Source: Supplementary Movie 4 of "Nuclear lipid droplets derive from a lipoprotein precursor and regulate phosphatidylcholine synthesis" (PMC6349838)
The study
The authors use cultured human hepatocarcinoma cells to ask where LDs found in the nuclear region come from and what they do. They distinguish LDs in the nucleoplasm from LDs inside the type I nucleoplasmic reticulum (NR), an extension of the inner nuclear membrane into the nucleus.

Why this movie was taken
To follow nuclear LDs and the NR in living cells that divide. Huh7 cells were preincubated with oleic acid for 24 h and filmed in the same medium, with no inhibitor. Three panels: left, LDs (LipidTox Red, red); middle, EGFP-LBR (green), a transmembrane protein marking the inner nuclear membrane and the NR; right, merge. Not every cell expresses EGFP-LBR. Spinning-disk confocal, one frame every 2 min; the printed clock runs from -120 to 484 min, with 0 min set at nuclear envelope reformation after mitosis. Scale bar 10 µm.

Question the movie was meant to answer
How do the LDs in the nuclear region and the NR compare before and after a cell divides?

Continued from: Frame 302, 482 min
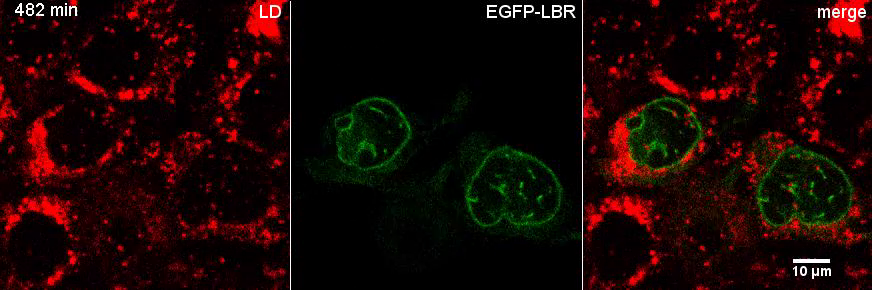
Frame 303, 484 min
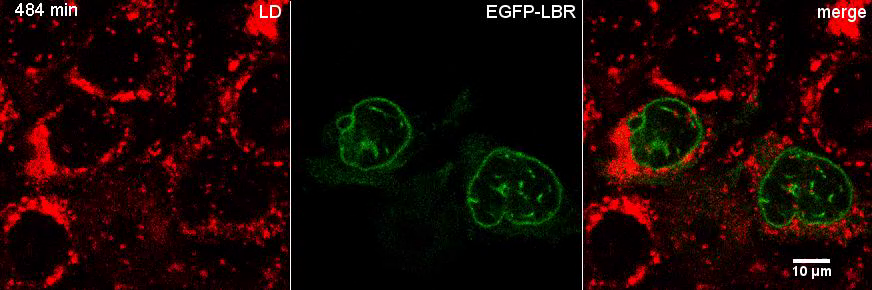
The daughters' nuclear architecture does not visibly change in these last 2 min. In the left nucleus, one LD stays at the end of the straight LBR strand and a few more lie just inside the rim nearest the sister. The ring remains closed and LD-free although the dense cytoplasmic cluster presses against it. The right nucleus keeps its notch, rods and small LDs. The large neighbour still shows only haze and no division, so its mitosis stays unproven.

Across the movie, envelope breakdown erased the mother's discrete NR and left her intranuclear LDs without a compartment. The daughters had LBR-lined internal membrane from the time their envelopes reformed. The left nucleus showed almost no LDs for three hours and about eight per section by the end; the right went from a few to about ten, similar to the mother. The first step, at 182 min, coincides with a change of focal plane, so the delay is secure only in outline, but the left nucleus's further rise does not depend on it. NR-like membrane therefore probably precedes most of its LDs. In hepatocytes, lumenal LDs can enter type I NR and emerge into the nucleoplasm (PMC8846306); one optical plane cannot show whether that happened here.

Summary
These oleate-fed hepatocarcinoma cells store neutral lipid in LDs, while LBR ties the inner nuclear membrane to lamina and chromatin. At -120 min the mother has a smooth envelope, a few LBR spots inside and up to about ten small intranuclear LDs in section, one overlapping an LBR spot. From -110 min her envelope is dented at opposite ends, and it opens by -102 min. LBR spreads into the ER, discrete NR is lost and the nuclear LDs lose their compartment. Between -44 and -40 min the cell cleaves and LBR coats two separated chromatin masses, probably because dephosphorylation restores its binding.

The daughters' nuclei swell by 2 min, with LBR-lined folds inside but almost no LDs, so reassembly largely excludes droplets. Both nuclei then keep growing, to about 310 and 430 µm² in section. Folds, partitions and spots persist, although focus and tilt explain most of their comings and goings. Small LDs become visible beside this membrane from 182 min, when the focal plane also changes. They then stay, and in the left nucleus they increase further by about 250 min, while cytoplasmic LDs keep redistributing around them.

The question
The movie answers this in outline. Before division, the nucleus has sparse NR-like spots and rods, with several small LDs (-120 min). After division, both daughters have more extensive internal LBR membrane, already present by 2 min and prominent at 58 min, but almost no LDs inside. By 240-332 min the right nucleus holds about ten LDs in section, as the mother did. The left goes from almost none before 180 min to about six by 260 min and eight by 484 min. LDs lie near LBR more often than chance predicts. NR-like membrane therefore probably precedes most of its LDs. The onset cannot be dated from the right nucleus alone, because LDs in the undivided neighbour's nucleus come into view at the same 182 min. Another movie of the study supports a real delay: one untreated daughter nucleus, marked by chromatin, goes from about four LDs near 100 min to about twelve by 340 min. One dividing cell, one optical plane and LBR alone cannot separate NR lumen, nucleoplasm and cytoplasmic clefts, or trace where the LDs came from.

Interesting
First, the left daughter keeps a closed LBR ring beside its nucleus to 484 min, LD-free although droplets press against it. It can be followed back to an LBR-lined compartment present by 34 min, so it probably dates from envelope reassembly. It could be a narrow-necked lobule or a micronucleus from a missegregated chromosome. I am confident it persists, but not which it is. A DNA label, z-stacks and an imported fluorescent reporter would distinguish them.

Second, the right nucleus's partition often meets a pinched rim (58, 332 min), and LDs pack into that notch or into a dent beside it (44-116 min). Incompletely merged chromosome lobes may leave clefts open to the cytoplasm, a route that brings LDs near without making them nuclear. I am moderately sure. Electron tomography, or nuclear pore and outer-membrane markers, could test it.

Third, the large neighbour probably repeats the mother's entry into mitosis: LBR-bearing cytoplasm pushes into its nucleus from about 440 min, the rim is lost by 456 min and LDs spread into the space by 464 min. Envelope loss, rather than droplet movement alone, would then be what mixes nuclear and cytoplasmic LDs. No division is seen, so this needs a DNA label and longer filming.

